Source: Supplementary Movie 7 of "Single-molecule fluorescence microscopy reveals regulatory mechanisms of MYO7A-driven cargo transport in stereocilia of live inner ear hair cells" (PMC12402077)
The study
The authors image single myosin molecules in stereocilia (actin-based protrusions on the apical surface) of live mouse vestibular hair cells in explant culture, using light-sheet (diSPIM) microscopy, and ask how the motor MYO7A behaves there under different conditions.

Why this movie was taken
It tests MYO7A tethered to the plasma membrane. A P2 hair cell co-expresses HaloTag-MYO7A-HMM-FRB (motor and neck fragment) and the membrane anchor IL2Rα-EGFP-FKBP; 500 nM AP21987 links the two. Only the HaloTag signal (sparse JFX554 ligand, 0.3 nM) appears to be shown, in inverted grey, so dark means fluorescence; few molecules carry dye, and dyes can bleach or go dark. One focal plane at 37 °C, one frame per second (100 ms exposure), clock 0 to 499 s. Scale bar 5 µm. Magenta circles, where present, are the authors' marks on selected molecules. Single panel.

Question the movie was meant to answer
How do individual MYO7A-HMM molecules behave in stereocilia over time when anchored to the plasma membrane?

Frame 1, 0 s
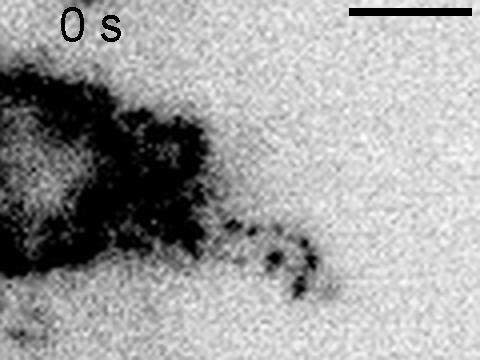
This is a vestibular hair cell, whose apical surface bears stereocilia: membrane-wrapped rods of parallel actin filaments with barbed ends toward the tips. MYO7A walks toward barbed ends, so a productive motor should travel from base to tip. Full-length MYO7A is known from other work to be held in check by its tail folding back onto the motor, and it needs partners to work as a transporter. The HMM fragment lacks that tail, and AP21987 couples it to IL2Rα in the plasma membrane, so the anchor stands in for a membrane cargo. The test is whether a tethered motor then stays bound, diffuses along the membrane or moves steadily tipward.

At the start, the cell already holds abundant labelled HMM: the soma is densely filled except for a paler interior, probably the nucleus, which excludes the protein. Beyond the apical surface, a sparse set of discrete puncta extends about 5 µm into the bundle, several of them clustered distally. So some HMM has already entered stereocilia, and the compact spots suggest molecules held nearly still during the 100 ms exposure. The larger spots may contain several molecules. One frame cannot show whether any is moving, or whether the distal ones arrived by walking.

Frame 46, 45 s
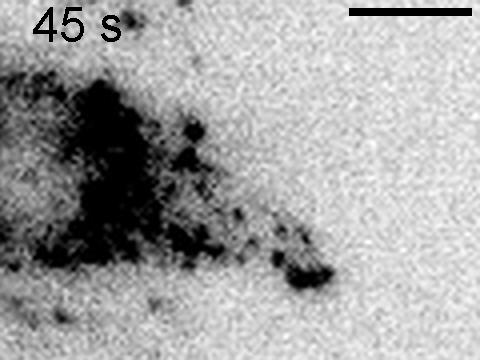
One tethered motor makes a tipward excursion from the base of the bundle. The authors' marked punctum advances about 1.6 µm between 27 and 34 s, pausing at 30 to 32 s, and is lost after 35 s, still about 0.9 µm short of the nearest distal puncta. Its direction fits a barbed-end motor, but about 0.2 µm/s is some 20 times the roughly 0.01 µm/s measured for purified, dimerised human MYO7A (PMC12125552). The anchor probably lets it diffuse along the membrane between brief actin contacts, which would give steps rather than a steady walk. It passes another punctum that stays in place, so a mix-up of molecules is also possible.

The outermost bundle gains about a third in signal, much of it already by 20 s, and at 45 s its separate spots merge into a dense, elongated patch. The marked molecule did not get that far, so it did not build the patch. Capture of other molecules near the barbed ends, or the bundle shifting in the focal plane, could. Bleaching cannot explain a rise.

In the apical cytoplasm, the nearly continuous signal has broken into rounded clumps that change place from moment to moment. Some are probably vesicles: IL2Rα is a transmembrane protein, so its anchor should also ride on trafficking membranes, carrying tethered HMM with it.

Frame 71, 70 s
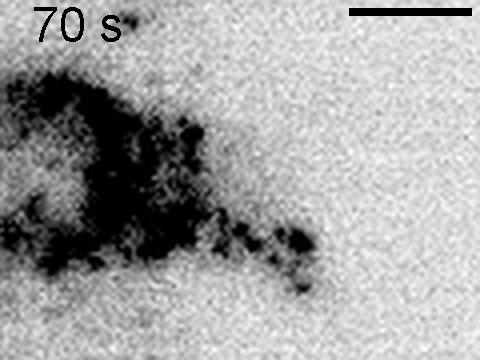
The tethered HMM still gathers in the distal bundle, but the molecules there turn over rather than building up steadily. The outermost part thins from about 48 s, is denser again around 58 s and 64 to 66 s, then weakens by 70 s, when the strongest spot lies nearly 2 µm away, nearer the base and to one side. That last switch takes about 4 s and runs opposite to barbed-end walking, so it probably reflects different molecules appearing and vanishing. Release, membrane diffusion, dye blinking and movement through the focal plane could all contribute.

The 45 s patch was therefore a transient high, and does not show net tipward accumulation. Even so, puncta keep returning to the same few places, each within about 0.2 µm, including one partway along the bundle. Recurrence at fixed places suggests preferred binding sites, probably tips or actin contacts on different stereocilia, which successive molecules can share.

The soma is dense again after looking speckled at 58 s, so its earlier thinning was not lasting bleaching. At 70 s a chain of puncta links the base to the distal group across a gap that was sparse at 58 s, but no single molecule can be traced along it.

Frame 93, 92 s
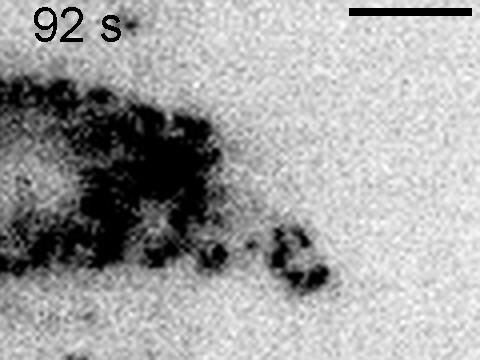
The distal bundle keeps its population of tethered HMM while individual puncta keep changing. The outermost site, weak at 70 s, is strong again by 74 to 77 s, fades around 88 s and is strong once more at 92 s, so the loss at 70 s was brief. From 74 s the puncta often surround a paler centre. This ring is about 2 to 3 µm across, too wide for one normal stereocilium, so it probably samples several stereocilia, although a locally swollen membrane is possible.

The chain of puncta joining base to tip is also temporary: it fills around 85 to 88 s, then leaves only a faint spot by 92 s. Since the distal group does not grow correspondingly, these proximal molecules probably diffused away, left focus or went dark rather than all walking tipward. Repeated occupancy of the distal region supports local retention with exchange, but does not establish directed transport.

In the soma, dense patches keep shifting without lasting loss, consistent with mobile HMM-bearing membranes.

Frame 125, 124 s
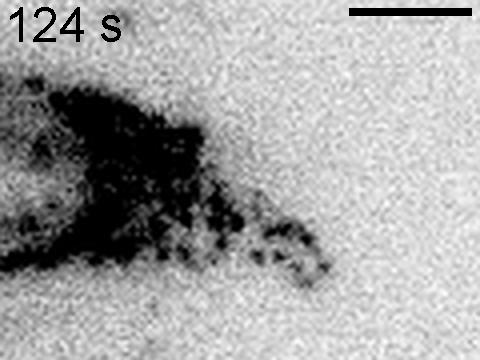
Tethered HMM thins at the outermost end of the bundle while it stays plentiful nearer the base. The outermost site, strong at 92 s, has broken into small puncta by 97 s and stays weaker through 124 s, a longer lapse than the brief one at 70 s. Puncta fill the base-to-tip gap at 97 to 103 s, thin out, and are numerous near the base again at 124 s. A front of motors walking tipward would have strengthened the distal group, so exchange by membrane diffusion, interrupted by short actin binding, probably still dominates; blinking or a focal shift could add to it.

One molecule marked by the authors, just proximal to a distal site, makes a short move: it shifts about 0.3 to 0.4 µm between 113 and 116 s, partly tipward and partly sideways, hovers within about 0.3 µm until 118 s, and is gone at 119 s. That could be one step between actin contacts followed by a brief hold, but it is too short to separate from diffusion, and blinking could have ended it. The apical cytoplasm regroups and is dense again by 124 s, so labelled HMM remains plentiful near the bundle.

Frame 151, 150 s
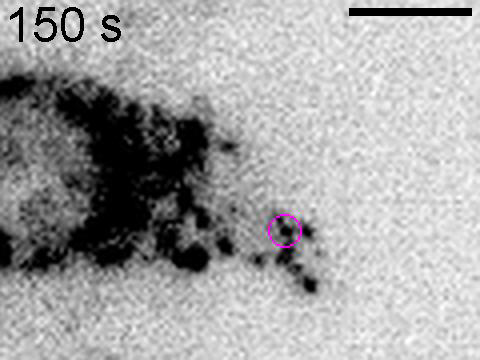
A marked MYO7A-HMM makes a stepwise tipward advance and joins a site that already holds other label. The punctum barely moves from 128 to 135 s, proximal to the distal group, then advances about 1.3 µm toward the tips by 146 s, pausing at 142 to 145 s, and is nearly stationary through 150 s. The average, roughly 0.1 µm/s, is about ten times the speed of purified, dimerised human MYO7A (PMC12125552), so continuous walking alone probably does not explain it. Brief actin binding alternating with membrane diffusion would give such steps, with the anchor keeping the motor close enough to rebind.

The place where the advance ends was occupied by a separate, strong punctum at nearly every second from 126 s. The marked one is faint until 138 s, is seen beside the resident at 140 to 143 s, and then merges with it. The strong signal at the end therefore includes the resident, and after the merger the two cannot be told apart. Shared use of one place suggests a capture site, probably a tip or a favoured actin contact.

The advance brings no general tipward build-up: neighbouring distal puncta keep appearing and thinning, and by 150 s only a few remain, including a strong outermost one. The apical cytoplasm continues to regroup.

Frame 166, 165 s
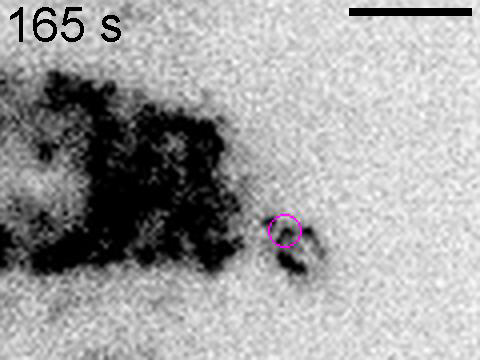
Tethered MYO7A-HMM is held at the site where the marked advance ended, but the held signal is not necessarily the molecule that arrived. The marked punctum stays within the resolution of its 150 s position, strong to 152 s, fading by 158 s, back at 160 s, almost lost at 162 s and faint at 165 s. The site was already occupied before the arrival, so the flicker may be two or more molecules blinking or exchanging, or focal shifts, rather than one continuous dwell. A molecule still advancing at 0.1 µm/s would have covered about 1.5 µm, so that movement has ended, probably at the tip of its own stereocilium or at a stalled contact on actin. Walking at the much slower speed of the purified motor would be barely visible here.

Two neighbouring groups also keep roughly their places from 152 s to about 162 s or beyond, forming a ring again, whereas the strong outermost spot at 150 s is largely gone by 152 s. Long holding and rapid loss thus coexist. The puncta near the base have mostly cleared without a lasting distal gain, while the apical cytoplasm fills again by 165 s.

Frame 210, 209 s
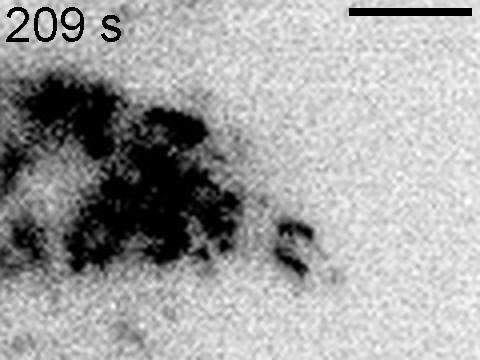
A second marked MYO7A-HMM moves tipward and ends at the same place as the first. Between 182 and 186 s the punctum advances about 1.1 µm, with every one-second move toward the tips, and the mark then stays put to the end of its display at 205 s. About 0.27 µm/s is far faster than purified MYO7A, so a burst of membrane diffusion between actin contacts is more likely than steady walking. The start lies beside a dense patch that had just formed at 180 to 181 s, so the identity of the molecule is uncertain.

The end point held a punctum almost every second before this arrival, including the one marked until 172 s. It therefore looks like a site that receives successive molecules, probably a tip or a favoured actin contact, rather than one motor stalled since 146 s. Anchoring may prolong the hold by letting a detached head rebind nearby.

A neighbouring elongated group also persists through 209 s, whereas the opposite side of the ring largely disappears at 187 s and is strong again by 202 s. The outermost site of the first 150 s has been mostly empty since about 165 s, so label now reaches roughly 0.8 µm less far along the bundle. Retention therefore varies between sites. HMM-rich patches in the soma keep rearranging around the probable nucleus.

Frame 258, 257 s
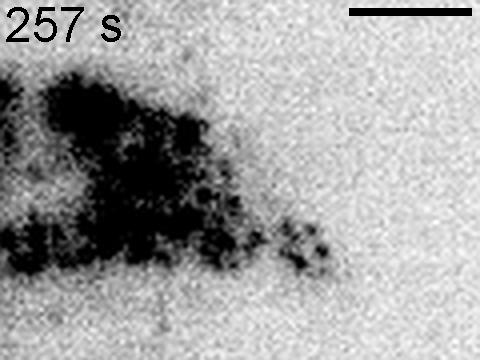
Tethered MYO7A-HMM stays retained in the distal bundle while molecules around the strongest site come and go. The elongated group seen at 209 s is still present at 257 s and appears at every sampled time, shifting by only a few tenths of a micrometre. This strengthens the case for a site that holds motors, probably on actin or near a tip, although exchange of molecules there would look the same.

Occupancy elsewhere is briefer: the opposite side of the group is weak at 233 s, dense at 241 s and broken into small puncta by 257 s. An outer punctum appears at 249 s; the one seen at 257 s lies about 0.6 µm away, mainly sideways, so it is more likely a different molecule than a tipward walk. Puncta enter the base-to-tip gap at 217 and 233 s without distal build-up.

The apical cytoplasm breaks into rounded clumps at 233 s, is dense by 241 s and partly clumped again by 257 s, consistent with moving HMM-bearing membranes.

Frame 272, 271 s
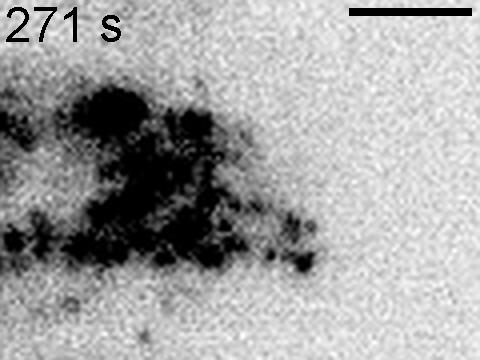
Tethered MYO7A-HMM stays at the persistent distal site while more HMM crowds into the base of the bundle. The outer end of that site is occupied at every second from 257 to 271 s, within a few tenths of a micrometre, so holding or rapid replacement continues there. An outer neighbour is less stable, nearly absent at 266 s, strong at 269 s and gone by 271 s.

Just beyond the apical surface, signal climbs by roughly 40% from about 257 s and is highest at 269 to 271 s, while the distal bundle gains only about 10%. HMM-rich membrane or apical cytoplasm moving into the focal plane would explain this better than motors delivering molecules to the tips. A proximal punctum stays near one place at 259 and 262 s, is not distinct at 264 s, and reappears there at 266 s. At 271 s a punctum lies about 0.7 µm closer to the tips, but the link is lost at 269 s, so diffusion or replacement is as likely as movement of one motor.

In the soma, a dense HMM-rich patch rounds up and shifts about 1 µm toward the bundle, mostly after 266 s. The distal site does not move with it, so it is probably a cluster of internal membranes relocating rather than cell drift.

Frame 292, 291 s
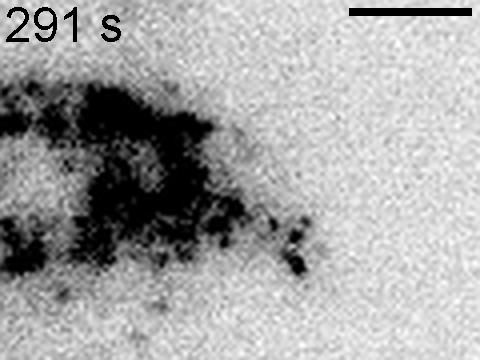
Tethered MYO7A-HMM is held at several distal sites for different lengths of time, again without a clear tipward run. The persistent site keeps its place within about 0.3 µm from 271 to 291 s. About 1 µm away on the tipward side, an outer punctum is faint at 274 s, strong from 278 to 284 s, faint at 288 s and gone by 291 s, barely moving throughout. That looks like a hold of 10 s or more, perhaps one motor bound to actin or caught near a tip before release, although bleaching, a focal shift or exchange of molecules could also end or sustain it.

The proximal punctum that seemed to have advanced by 271 s does not continue, which weakens walking as its explanation. Other puncta enter the base-to-tip gap only briefly.

In the soma, the rounded patch of 271 s joins a broad HMM-rich band by 274 s and separates partly again later, so that clustering was transient regrouping, probably of internal membranes, rather than sustained movement toward the bundle.

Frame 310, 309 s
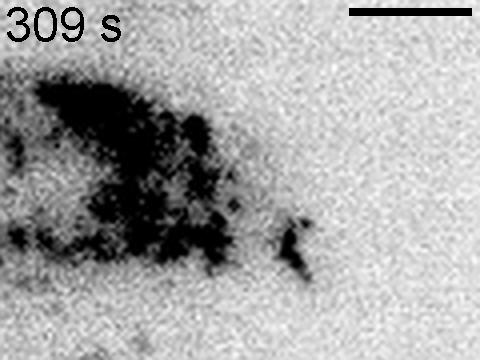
Tethered MYO7A-HMM remains held in the distal bundle while brief visits from the base leave no lasting gain there. The persistent site stays within about 0.3 µm from 291 to 309 s, and a weaker punctum about 1.7 µm away, mainly sideways, recurs at nearly one place. Retention at separate positions fits motors held on actin or near tips, possibly in different stereocilia, although replacement molecules would look the same.

At 297 s, puncta bridge the gap from the apical surface to the distal group; by 300 s the basal part has cleared. Walking at the earlier 0.1 µm/s would cover only 0.3 µm in that time, so membrane diffusion, dye loss or a focal shift is more likely. The distal strand likewise separates by 303 to 306 s and fills again by 309 s, without a traceable run.

In the apical cytoplasm, a rounded HMM-rich clump keeps its place from 300 to 309 s while its surroundings regroup, suggesting that some internal membranes are held while others move.

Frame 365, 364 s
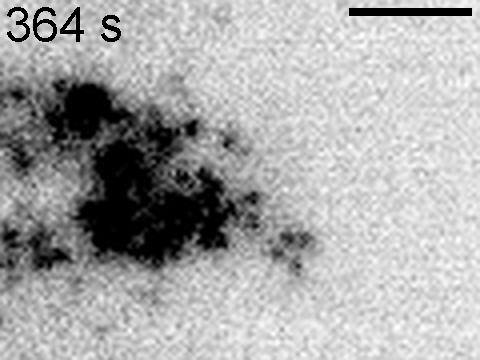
Tethered MYO7A-HMM becomes sparser in the distal bundle, and what remains resolves into separately held molecules. Distal signal falls by about a quarter between 309 and 345 s, more than the soma signal does, so bleaching, release without full replacement, or a focal shift is outpacing new arrivals; the soma display is close to saturated and may hide part of its own loss. The persistent site, elongated at 309 s, breaks into puncta by 318 s and regroups at 327 to 336 s. Around 346 to 355 s, three distal puncta lie 0.7 to 1.5 µm apart; two are present nearly every second within about 0.2 µm of their places, and the outermost one comes and goes. My "persistent site" was therefore probably several neighbouring holding sites, perhaps on different stereocilia.

Closer to the base, one punctum also recurs at a fixed place at nearly every second, whereas others appear at scattered positions, moving apparently tipward and then baseward from one second to the next. That is how brief visits by diffusing molecules would look, and no tipward advance can be followed through them. By 364 s the distal puncta are fainter and blurred.

Beside the probable nucleus, an HMM-rich clump stays nearly in place from 327 to 355 s, then merges into a broader mass by 364 s, again suggesting internal membranes that pause before regrouping.

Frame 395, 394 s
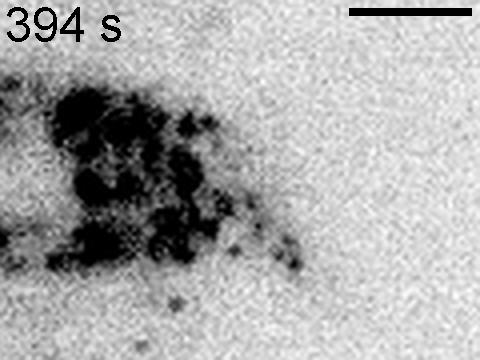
Tethered MYO7A-HMM is held most firmly at the outermost site still occupied. Its punctum, faint at 364 s, lies within about 0.2 µm of the same place at every sampled time through 394 s, although a second spot appears close beside it at 379 s. In the first 150 s, label reached about 0.8 µm farther along the bundle, so this site is either the tip of a shorter stereocilium or a contact along a longer one. A motor stopped at barbed ends or stalled on actin would look like this, with the anchor keeping it near enough to rebind. Exchange of motors at a capture site would look the same.

Another punctum, nearer the base, recurs from 379 to 394 s within about 0.5 µm, so holding is not confined to one place. Puncta between these two line up from 384 s, but change position too irregularly to establish a run. A faint spot about 1.4 µm beyond the outermost site at 374 s is gone by 379 s.

In the soma, HMM-rich membranes separate into rounded clumps by 394 s, continuing their regrouping, while one dense patch along the cell's margin persists throughout.

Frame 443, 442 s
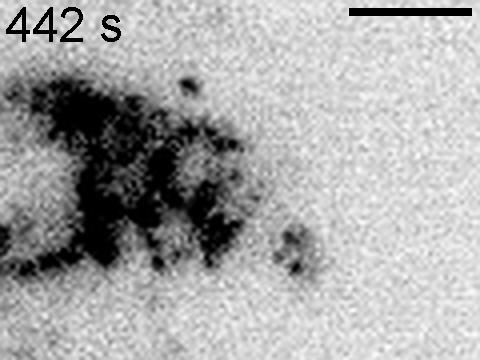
Tethered MYO7A-HMM remains held at two distal positions, with no clear tipward run between 394 and 442 s. The outermost site stays within about 0.3 µm, although it is faint at 426 s. A second site, roughly 1.2 µm away, is occupied at most sampled times; at 426 s its signal splits into two displaced spots, so exchange between molecules is likely there. This supports long retention near tips or on stalled actin contacts.

Puncta line the route from the apical surface to these sites until 418 s, but have mostly cleared by 442 s without a distal gain, again pointing to release, diffusion, dye loss or a focal shift rather than delivery.

An isolated punctum appears beside the cell's flank at 426 s, lies about 1.4 µm away at 434 s and barely moves afterward. It lies outside the bundle, so it is probably not a stereociliary motor.

In the apical cytoplasm, HMM-rich membranes regroup around new pale pockets by 442 s, while the marginal patch persists.

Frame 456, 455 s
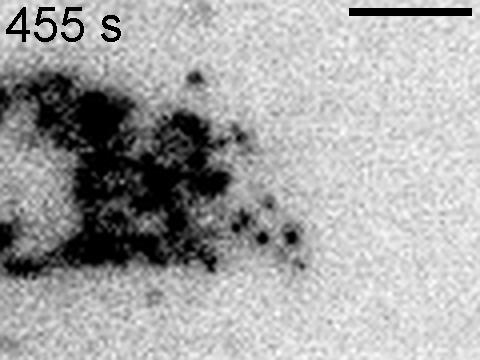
Tethered MYO7A-HMM keeps its two held positions in the distal bundle, about 1.2 µm apart, while other molecules pass through around them. A punctum occupies each site, within about 0.3 µm, at most sampled times, but by 455 s the outermost is faint and the other has become strong and compact. Motors bound to actin or caught near tips, with occasional replacement, would explain this.

A third punctum farther out appears at 444 s and recurs in nearly the same area until 453 s, then is lost by 455 s. To one side, a punctum lies progressively closer to the base between 446 and 453 s, by about 1 µm in all. If it is one molecule, its direction is wrong for a barbed-end motor, so membrane diffusion is more likely, although separate molecules could mimic it.

Puncta re-enter the base-to-tip gap by 453 to 455 s, again without a traceable run. In the apical cytoplasm, HMM-rich membranes fill the pale pockets of 442 s within about 2 s, then keep regrouping.

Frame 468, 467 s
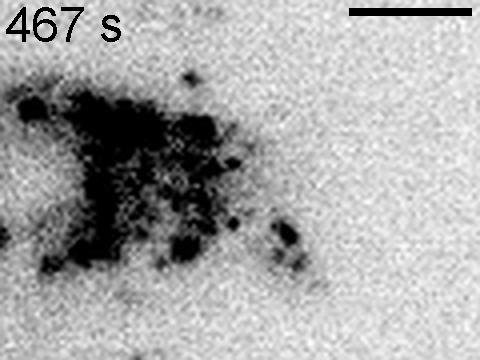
Tethered MYO7A-HMM remains at its two distal positions, about 1.1 µm apart, with no clear tipward run. The stronger punctum is present at nearly every second from 455 to 467 s and scatters by no more than about 0.4 µm around one place, with no trend. Continued advance at the 0.1 µm/s of the earlier excursion would have carried it more than 1 µm, so no such advance is under way. The speed of purified MYO7A, near 0.01 µm/s, would give only about 0.1 µm, so slow walking within the site cannot be excluded. Stalled actin contacts or capture near a tip remain the likeliest causes. The outermost site is continuously occupied but weaker. The two join into an arc at 465 s and separate again by 467 s, suggesting molecules visiting between them, or a brief focal shift.

More proximal puncta recur until 463 to 465 s, then mostly disappear without an obvious distal gain, again favouring diffusion, release or dye loss over delivery. The punctum beside the flank also barely moves, so immobility alone does not prove binding to stereociliary actin.

HMM-rich membranes in the soma regroup within seconds, while one rounded clump near the probable nucleus holds its place from 461 s.

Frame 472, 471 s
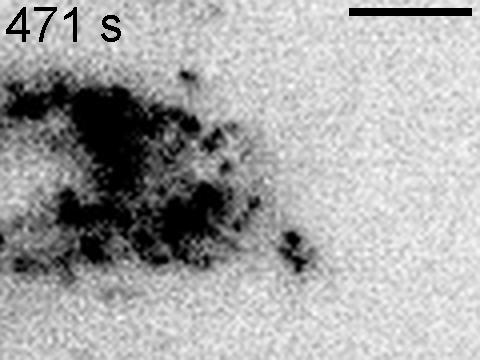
Tethered MYO7A-HMM stays anchored at its two distal positions, still about 1 µm apart, and the two sites behave differently. The inner one is occupied at every second from 467 to 471 s and shifts by no more than about 0.3 µm, as expected of a motor rebinding stalled actin contacts. The outer site is strong at 468 s, faint at 469 s and visible again at 470 to 471 s. That is probably brief dye blinking or quick exchange at a capture site. Four seconds at the earlier 0.1 µm/s would give only 0.4 µm, so this interval alone cannot exclude slow walking.

Small puncta appear in the base-to-tip gap at 468 s and do not persist as a traceable run.

In the soma, the HMM-rich column beside the probable nucleus splits into two masses by 470 s, then partly reconnects while a dense clump forms near the apical surface by 471 s. Changes this fast probably reflect internal membranes passing through the thin focal plane as well as moving within it.

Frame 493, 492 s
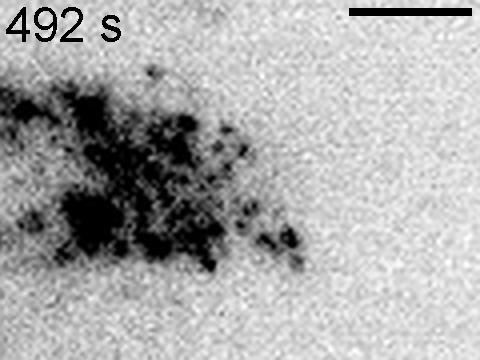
Tethered MYO7A-HMM occupies the inner distal site at every second from 471 to 492 s, with a scatter of only about 0.2 µm and no drift. Advance at the 0.1 µm/s of the earlier excursion would have reached about 2 µm, so this signal is clearly not repeating it. Purified, dimerised human MYO7A moves near 0.01 µm/s (PMC12125552), which would give only about 0.2 µm in this time, so slow walking cannot be ruled out from this interval alone. Anchored motors probably rebind stalled actin contacts there, although replacement would look the same. The outer site, still 1 µm away, is weaker at 474 and 492 s but keeps its place.

A more proximal punctum appears at 482 s, is lost by 485 s and recurs nearby at 492 s, suggesting brief capture rather than a run.

The punctum beside the flank, nearly still earlier, shifts away from the bundle in two moves, after 474 and after 488 s, about 1.3 µm in all. If it is one object, it is probably mobile membrane rather than permanently stuck material.

In the soma, the apical clump of 471 s breaks up by 478 s, while a dense HMM-rich mass settles beside the probable nucleus.

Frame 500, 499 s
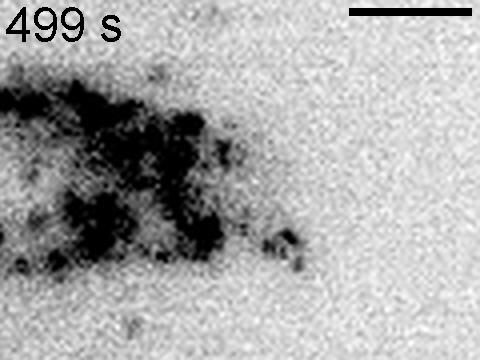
Tethered MYO7A-HMM ends the movie as it has mostly behaved throughout: retained in the distal bundle, with no clear tipward run from 492 to 499 s. Both held sites keep their places within about 0.3 µm, the outer one still weaker. Seven seconds is short, but it extends the inner site's occupancy, which probably reflects repeated rebinding to stalled actin contacts or capture near a tip, by one motor or successive ones.

About 1 µm from the inner site, the proximal punctum of 492 s recurs near its place at 493 to 494 s, is unclear at 496 to 497 s and returns by 498 s. That fits repeated capture or blinking better than walking.

In the soma, the HMM-rich mass merges with its surroundings and separates again by 499 s, while a dense band gathers near the apical surface. Labelled HMM is therefore still plentiful near the bundle.

Over the whole movie, anchored HMM shows long occupancy of a few fixed sites and three short, stepwise tipward advances of 1 to 1.6 µm. Distal signal is nearly 40% lower now than in the first 100 s, so there is no sustained tip accumulation, although bleaching limits how far that can be read.

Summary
MYO7A-HMM lacks the tail that is known to restrain the full-length motor. AP21987 couples it to IL2Rα, so motors in stereocilia can diffuse with the membrane or engage actin whose barbed ends face the tips. Labelled HMM was in the distal bundle from the start and recurred for minutes at a few fixed places, each within about 0.2 µm, while individual signals changed from second to second. Three molecules marked by the authors advanced tipward in short, uneven moves: about 1.6 µm at 27 to 34 s, 1.3 µm at 135 to 146 s and 1.1 µm at 182 to 186 s, with a smaller move at 113 to 116 s. The second and third ended at one site that was already occupied. The outermost site was lost by about 165 s, and distal signal fell again between 300 and 345 s, ending nearly 40% below its early level. Puncta nearer the base came and went without lasting distal gain. HMM-rich material in the soma, probably partly vesicles, regrouped throughout.

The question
Membrane-anchored MYO7A-HMM mostly occupies fixed distal sites or visits briefly, and only occasionally steps toward the tips; long, steady runs are not seen. The advances average 0.1 to 0.3 µm/s, about 10 to 25 times the roughly 0.01 µm/s of purified, dimerised human MYO7A (PMC12125552), so they probably combine short actin binding with membrane diffusion rather than continuous walking. In the authors' free-HaloTag movie, spots rarely recur in one place, so free diffusion of the tag does not explain the fixed sites here. In their movie of undimerised, unanchored HMM, marked molecules also step about 0.8 to 1.2 µm tipward in 7 to 8 s, so anchoring is not needed for such steps, and one movie cannot show whether it makes them more frequent. Long occupancy, such as the inner site from 471 to 492 s, need not be one molecule, and walking at the purified speed would be hard to see over that time. Dye blinking, exchange and the single focal plane limit identity, and without a motor-dead control holding cannot be assigned to actin binding.

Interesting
First, two marked molecules ended, 40 s apart, at the same place, where a punctum was seen almost continuously from 20 s to about 200 s. Particular tips or actin contacts may capture motors repeatedly. The late inner site, dominant from about 275 s, lies about 0.4 µm away, so it may be another site or a local shift. Confidence is moderate for a shared site and low for its identity; two-colour HaloTag labelling with a tip marker would separate reuse from one long dwell.

Second, the outermost site, occupied for about 150 s, emptied, while the site 0.8 µm nearer the base or to one side kept its place to 499 s. A general bundle drift is therefore unlikely; loss of molecules, bleaching or one stereocilium leaving the focal plane could explain it. Confidence in the cause is low; volumetric imaging with an actin label would decide.

Third, HMM-rich clumps in the soma regroup within seconds, while a punctum beside the flank, seen from 426 s, paused and then shifted. Tethered motor may ride trafficking membranes. Confidence is moderate; imaging IL2Rα-EGFP simultaneously, with and without AP21987 or microtubule disruption, would test this.

